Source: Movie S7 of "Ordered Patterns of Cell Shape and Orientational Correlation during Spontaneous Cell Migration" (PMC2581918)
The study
The authors film single Dictyostelium discoideum cells moving without any chemoattractant, in the vegetative or the starved state. They trace the cell outline over time and test what the lipid phosphatase PTEN and the lipid kinase PI3K do in shape changes and movement.

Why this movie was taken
It shows a vegetative (not starved) cell of the pten null mutant, made in the AX-2 strain, for comparison with wild-type, PI3K-inhibited and pi3k1/2 null cells. Vegetative cells were placed at low density on agar in phosphate buffer, at 22 °C. Single panel, label-free phase contrast with a 20x objective, background flattened; no fluorescent marker is described for this movie. The methods give 1 s between images, and the file has 500 frames; the interval is not stated for this file specifically. No clock or scale bar is visible in the two frames seen.

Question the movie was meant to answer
How does the outline of a vegetative cell without PTEN change over time, and does the cell move?

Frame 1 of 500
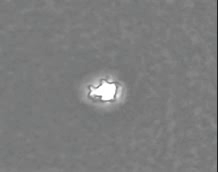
This lone Dictyostelium amoeba moves by remodelling its cortex: branched actin polymerising under the membrane pushes out pseudopods, while myosin II contracts the rear and sides and pulls failed protrusions back in. PI3K makes PIP3, which promotes actin assembly at the membrane, and PTEN converts it back to PIP2. In wild-type cells, other work places PTEN on the membrane away from protrusions, confining PIP3 to a few patches. This mutant lacks PTEN, so PIP3 is probably higher and more widespread; no marker here reports it. With no chemoattractant to orient the cell, the movie tests whether its own signalling can still organise protrusions into a lasting front and carry it across the agar. Vegetative cells, unlike starved ones, are typically not strongly elongated.

At the start the cell has no single clear front. A forked lobe projects from one end, a pointed protrusion rises from one flank, and angular corners mark the broad opposite end, with concave stretches of cortex between them. That fits several protrusion sites competing at once, as expected if PIP3 is poorly confined, but wild-type vegetative cells can also look irregular. The phase halo hides internal detail, and one frame cannot show which projections are growing or retracting, or whether the cell is moving.

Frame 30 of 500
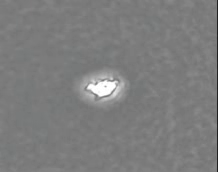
The cell reshapes its cortex while its body creeps slowly: over these 29 frames (about half a minute if the interval is 1 s), protrusions at different sites grow and shrink, and the body shifts by about a seventh of a cell length toward the serrated flank and the pointed end. The forked lobe resolves into a single blunt point that reaches slightly farther out, and the notch beside it fills in. The pointed flank protrusion sinks back to small serrations. At the broad end, one corner is drawn in, leaving a smooth oblique edge, while the other extends into a point. A short spike also forms on the flank opposite the serrations.

The smooth edge probably reflects myosin II contraction, and the points local actin assembly. The cell is now somewhat longer, with projections at both ends, so it has an axis but no dominant front. Opposing protrusions would cancel much of each other's pull, as expected if PIP3 is poorly confined, though half a minute of indecision could also occur in a wild-type cell.

A dark spot appears inside the body by frame 23 and strengthens. It may be a contractile vacuole filling, but phase contrast alone cannot identify it.

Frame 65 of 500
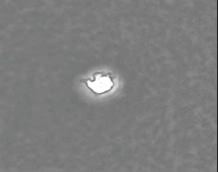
The cell shows the first hint of sidedness, as protrusion becomes concentrated on one flank while the opposite flank rounds up. The spike opposite the serrations first widens into a blunt lobe and persists for many frames, but it is then withdrawn within about six frames, leaving a smooth convex border. So rapid a loss suggests that adhesion let go and myosin II pulled the cortex in, although actin and myosin are not labelled here.

The serrated flank meanwhile pushes out ragged lobes, and a deep notch separates them from a thin projection at the formerly blunt end. A finer filament appeared near that end at about frames 38–48, perhaps a filopodium or retraction fibre. The body shortens and creeps on toward the ragged flank, by about a sixth of a cell length.

Losing PTEN therefore does not prevent this cell from retracting a protrusion. Several projections still share the active side, consistent with poorly confined PIP3, and whether this flank becomes a lasting front is still open.

A second dark spot joins the first by frame 33, and both have almost gone by frame 65. Paired spots that come and go suit contractile vacuoles, although focus could contribute.

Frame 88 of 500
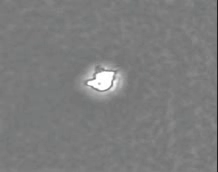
The cell keeps its sidedness, and cytoplasm now appears to move into protrusions that began thin. The projection at the formerly blunt end first lengthens to a fine tip, then loses that tip within about six frames while its base widens into a stubby lobe and the deep notch opens out. Local actin assembly probably made the thin extension, and pressure from the contracting cortex could then have filled its base, though neither is measured here.

On the active flank, ragged thin edges consolidate into a solid, pointed corner, while a faint new flap appears between it and the lobe. The smooth opposite border follows slightly, so the body creeps toward the active flank by about a seventh of its length. Rear retraction is therefore accompanying protrusion, but the end lobe and corner still point apart, so no single front dominates.

A new dark spot sharpens inside the body, at the base of the end lobe, away from the sites of the earlier pair. A separate contractile vacuole would explain this, but phase contrast alone cannot identify it.

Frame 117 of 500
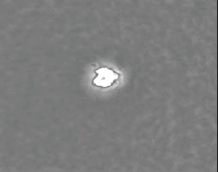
The cell gives up one of its competing projections and starts another on the far side. The lobe at the formerly blunt end tapers to a thin tip, shrinks to a stub within about 15 frames and is then absorbed into a rounded edge. Adhesion there probably weakened while the cortex pulled it in. The pointed corner on the active flank also rounds off, and a sharp point soon appears just beside it, roughly opposite the lost lobe, then broadens. Either actin assembly began at a new site or the old one slid along the membrane.

The flap on the active flank fills in as a small lobe, with a faint new extension beyond it. The cell becomes compact and shifts by about a sixth of its length, both away from the withdrawn end and toward the active flank, since borders on those sides advance as the opposite ones retract. Small shifts of this kind have added up: the body now lies about half a cell length from its start, after a nearly straight, steady creep toward the flank that has stayed active. The individual projections keep changing, so the direction has outlasted each of them.

The dark spot fades, is absent for about 15 frames, then one reappears nearer the cell centre. This suits contractile vacuoles emptying and refilling, though a focus change could mimic it.

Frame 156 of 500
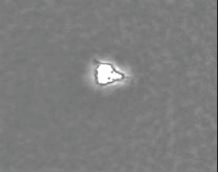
The cell gains a clearer front-to-back shape just as its travel stops. The body creeps on until about frame 130, then stays within about a twentieth of a cell length while the new shape forms. The sharp point from the last interval is withdrawn first, yet a faint flap appears just beyond the same border. Within about 14 frames a cone forms there, with a fine filament ahead of it. That filament reaches past the cell's edge at the start of this interval, so it is more likely a filopodium than a retraction fibre. The cone has almost stopped lengthening by about frame 143.

On the opposite side, the faint extension fills into a pointed lobe, the notch closes, and the border becomes broad and ragged. A thin projection persists at its corner, so neither end has clearly won. The cone may therefore be pulling against that side more than leading the cell. Regrowth near a recently lost point suggests that local actin-promoting signals lingered, though no marker shows them.

The central dark spot disappears, and two spots later appear nearer the cone. They suit contractile vacuoles filling, but differ in position, so they need not be the same organelle.

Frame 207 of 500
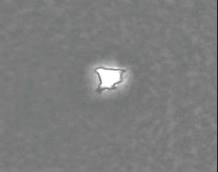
The cell loses the front-to-back shape it had just gained, returns to several competing projections and begins to go back on itself. The thin projection at the corner of the ragged side disappears first, and that border straightens, then bows inward between two corners. Such an edge suggests cortex under tension between adhesion sites, though neither tension nor adhesion is measured.

The cone advances hardly at all. Its leading filament thickens and is gone by frame 173, leaving small points at the tip. The cone then widens into a triangle and flattens by frame 199, so this filament did not establish a lasting front. As it flattens, a sharp projection grows from the flank beside it, and dark, ragged extensions form on the opposite flank and nearby corner. Actin assembly has probably moved to these sites, consistent with unconfined PIP3 but not proof of it. The body shifts by about a tenth of its length, partly reversing its earlier creep, so the polarity that carried it for the first 130 frames has failed.

One dark spot fades by about frame 168 while the other is drawn out into a streak. Both are visible again at frame 181 and are gone by frame 190, which still suits contractile vacuoles filling and emptying.

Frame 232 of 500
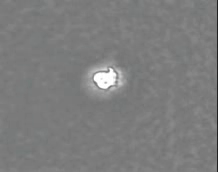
The cell pulls in its competing corners and rounds up, then starts a new protrusion. The sharp projection blunts and is absorbed by about frame 219. The dark, ragged extension at the opposite corner never fills with cytoplasm: it thins into a faint strand as the body withdraws, and is gone by frame 228. It could be a retraction fibre or a collapsing thin flap, so if actin assembly had moved there, as I suggested, it did not last. As this corner lets go, the inwardly bowed edges become convex, supporting the idea that adhesions held the cortex under tension.

From about frame 224, a small finger grows near the lost projection, while the flank beside it breaks into fine serrations, probably several small actin-driven sites. Protrusion is again crowded onto one side, yet the body shifts only slightly, and away from that side, so this is not yet a working front.

Two dark spots return inside the body by frame 232, again suggesting contractile vacuoles refilling.

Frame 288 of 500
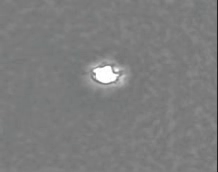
The cell again raises protrusions at opposite ends and abandons the larger one. The small finger fills into a blunt lobe and the serrations smooth out by frame 241, so those fine sites probably merged or stalled. Meanwhile the smooth opposite end tapers and lengthens into a stout cone, then loses it between frames 260 and 269. The cone grew over roughly 25 frames but was lost in under ten, which suggests that adhesion let go and the cortex contracted.

As the cone fails, a thin, ragged flap spreads from the border between it and the lobe, and the body rounds up behind it. The flap does not collapse: between frames 273 and 288 its interior becomes as bright as the body and its outline joins the cell border, so cytoplasm has probably moved into it. A thin new projection forms on the far side, with a notch between it and the lobe. The body creeps about a sixth of its length toward the side bearing the lobe and flap, resuming its earlier direction, so a filled flap here goes with net displacement.

The two dark spots vanish, one returns by frame 260, and it too is gone by frame 277, still suiting contractile vacuole cycling.

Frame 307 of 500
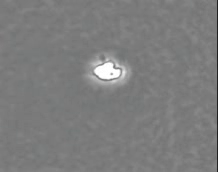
The cell consolidates its ragged edges instead of launching a large new pseudopod. At one end, beside the notch, thin irregular extensions give way to a smooth, rounded lobe by frame 307. Cytoplasm has probably filled the base of these actin-built extensions while their tips retracted. The lobe's growth narrows the notch into a cleft. The opposite end also loses its ragged fringe and becomes a smooth taper.

The body creeps about an eighth of its length toward the notched side, and the far border follows, so protrusion and retraction are briefly coordinated. A faint dark patch outside the leading border strengthens from about frame 301. It could be a thin new flap, but its connection to the cell is unclear and it may be detached material.

An internal dark spot appears by about frame 292, weakens around frames 302–303 and then strengthens through frame 307, in nearly the same place. A contractile vacuole that partly empties and refills would look like this, although focus could also account for the dip.

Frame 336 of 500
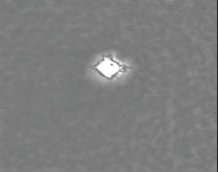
The cell spreads protrusion over three sides again, while its trailing border is drawn into a corner. The tapered end pushes out a stubby finger by frame 317, which thins to a point by frame 326. The cleft closes by frame 317 and its lobe is absorbed. In its place, thin, ragged extensions end in a looped projection with a fine tip, probably thin actin-rich flaps with little cytoplasm.

On the side between these ends, a ragged flap reaches the dark patch by frame 331 and begins to fill. This favours the patch being a thin part of the cell, though the cell could instead have reached detached material. The body creeps about a seventh of its length that way, although the other two projections point across this direction, as expected if PIP3 is poorly confined.

The internal spot is darkest at frame 317 and nearly vanishes within four frames. Slow growth with rapid loss strongly suits contractile vacuole discharge; by frame 336 another spot appears elsewhere, perhaps a second vacuole.

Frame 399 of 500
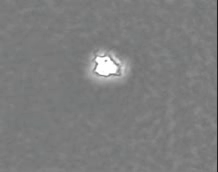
The cell keeps swapping protrusions while gaining little ground. The looped projection never fills with cytoplasm: it shrinks to a short strand by frame 357 and is gone by frame 367, as expected of a thin actin-rich flap that failed. The pointed end opposite instead swells into a stout cone by frame 367, then is pulled back to a corner by frame 378. A small point appears beside it and broadens into a lobe by frame 389, with a notch between them, so actin assembly has probably moved to a neighbouring stretch of cortex.

The ragged flap between the ends fills into an angular corner by about frame 345, further favouring the earlier dark patch being part of the cell. That corner swells into a blunt cone by about frame 371 and then merges with the border beside the new lobe. By frame 399 the lobe faces a sharp corner across the body, and net displacement over the interval is only about a tenth of a cell length. Competition persists, consistent with poorly confined PIP3, though PIP3 is unmeasured.

The internal spot vanishes at about frame 355. A fainter one shows briefly elsewhere around frame 363, and from frame 384 one near the blunt corner strengthens. Several contractile vacuoles, or one system with several bladders, would explain this.

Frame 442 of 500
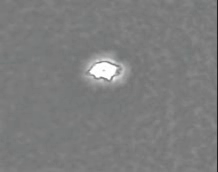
The cell clears one flank of protrusions and crowds them onto the opposite side and both ends, so it regains some sidedness. The new lobe is absorbed and the sharp corner across the body rounds off by frame 406. By frame 421 the flank where the lobe stood bows inward between two points. One point is then lost within about seven frames, leaving a smooth convex border, as if adhesion there let go and cortical tension was released. A faint strand left outside this border also disappears, perhaps a retraction fibre or failed flap.

The other point spreads into a thin flap that fills into a cone by frame 442, while a ragged flap persists at the opposite end and a spike forms between them. The body creeps about a fifth of its length away from the smooth border, across the axis joining its two ends, so they still compete. This movement runs back against the earlier advance.

Internal spots appear and fade in different places, with two or three visible together around frames 402–410 and two at frame 438, so several contractile vacuoles or bladders are probably cycling.

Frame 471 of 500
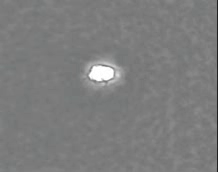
The cell withdraws its competing protrusions almost together and rounds into a compact body, then restarts protrusion near one it has just lost. The ragged end flap disappears by frame 452, and the opposite cone loses its tip by about frame 454. The spike between them shrinks to a nub by frame 457, leaving most of the border smooth and convex. Such widespread loss suggests a brief drop in actin-driven protrusion, with cortical tension pulling in several weakly attached sites, though neither is measured. If PIP3 is indeed high and widespread, that alone does not keep protrusions going.

Fine serrations at the former cone's end, clear by frames 461 to 466, become a small, blunt lobe by frame 471, when a short spur also marks the border near the lost spike. The body shifts by about a sixth of its length toward the new lobe and away from the smooth flank, as the flap end and that flank both pull in. It is therefore still moving back against its earlier advance, mainly by retraction, and the new lobe is not yet a working front.

The internal spot is gone by frame 444 and does not return in that place, consistent with contractile vacuole discharge, although the saturated interior could hide a refilling vacuole.

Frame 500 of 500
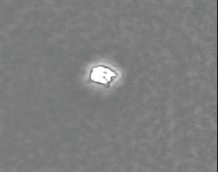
The cell moves protrusion to the opposite end again, so the restarted lobe also fails to become a front. From about frame 473 a thin, curved strand reaches out beside that lobe, but it never fills and is nearly gone by frame 500, while the lobe is absorbed into a smooth, steep border. The strand lengthens before the border pulls back, so it was probably a filopodium or thin flap more than a retraction fibre.

The spur near the lost spike first breaks into serrations, then consolidates into a stubby corner by frame 495. A second point appears at the formerly rounded end by frame 490 and fills with cytoplasm, leaving a notch between the two. The body shifts only slightly.

Two internal spots appear one after the other and enlarge side by side, supporting several contractile vacuoles.

Throughout the movie this cell can protrude, adhere and retract. It makes two slow advances of about half a cell length each, but each is followed by a reversal, and no single projection leads it for long. In other work on starved pten nulls in buffer, cells crawl at less than half the control speed, with less directional persistence and more lateral pseudopods (PMC4172592). Poorly confined PIP3 could explain this behaviour, but proof would need a PIP3 marker and many wild-type cells.

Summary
This amoeba changes shape through a balance between actin assembly, which probably drives its protrusions, and cortical contraction, which probably retracts them. Without PTEN, PIP3 is expected to be poorly confined, but neither it nor the cytoskeleton is labelled. Times assume 1 s per frame.

The cell starts with several projections (frame 1). It then creeps steadily and almost straight for about 130 frames, covering about 0.6 of a cell length, with protrusion favouring one flank. A cone with a fine leading filament forms by frame 156, but travel has already stopped. The cone flattens by frame 199 and the body goes back about a fifth of a length by frame 232, rounding up on the way. An opposite cone grows and is lost by frame 269, while a ragged flap fills beside it. From frame 232 to about 395 the body advances again by about half a length, to nearly one cell length from its start. It then reverses, withdraws most projections around frames 452–457, and ends with two neighbouring points. So the direction of travel can outlast individual projections, but it does not hold.

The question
The movie answers the question clearly for this cell, but only partly for the role of PTEN. The outline stays compact and irregular, with projections appearing, filling or failing, and retracting at changing sites (frames 1, 156, 207, 232, 399 and 500). The cell does move, slowly, in two advances and two reversals: it is about 0.9 of a cell length away near frame 396 and 0.6 at the end.

The study's three wild-type vegetative movies show that low travel alone does not set this mutant apart. Over the same 500 frames, the elongating and oscillating wild-type cells end only about a quarter and a sixth of a length from their start, while the rotating one ends about one and a half lengths away. The outline differs more: the mutant is rounder, with a mean length-to-width ratio of 1.4 against about 1.7 in all three wild-type cells, and the pi3k1/2 null cell also averages 1.4. These are single cells, and their frame intervals are assumed to match. In other work, pten null cells have higher PIP3 and form more pseudopods, and crawl more slowly and less persistently (PMC11317092, PMC4172592), and PIP3 waves are lost although Ras waves continue (PMC6432713). That could explain local, shifting protrusion without a stable PIP3 pattern, but one unlabelled cell cannot prove the cause.

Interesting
1. Dark internal spots repeatedly grow and vanish. One strengthens over frames 303–317, then nearly disappears within four frames, and two lie side by side at frame 500. They are probably several contractile vacuoles expelling water (fairly confident, although focus and saturation limit this). In wild-type cells placed in water, vacuoles marked with dajumin-GFP last about 34 s (PMC7262877), a similar scale. A dajumin-GFP marker and changes in buffer osmolarity would test it here.

2. Most projections disappear close together, around frames 207–228 and 442–457, before new protrusion dominates. This could mean that actin assembly or contraction switches across the whole cortex, but two episodes could be chance (low confidence). Correlating protrusion around the outline in many cells, with actin, PIP3 and myosin II markers, would test it.

3. Thin extensions have different fates: the flaps of frames 257–288 and 331–345 fill, and the body moves toward them, whereas the looped projection of frames 336–367 and the strand of frames 473–500 collapse. Adhesion or local cortical weakness may decide which ones cytoplasm enters (low to moderate confidence). Imaging actin and substrate contact together, and altering adhesion, would separate these explanations.

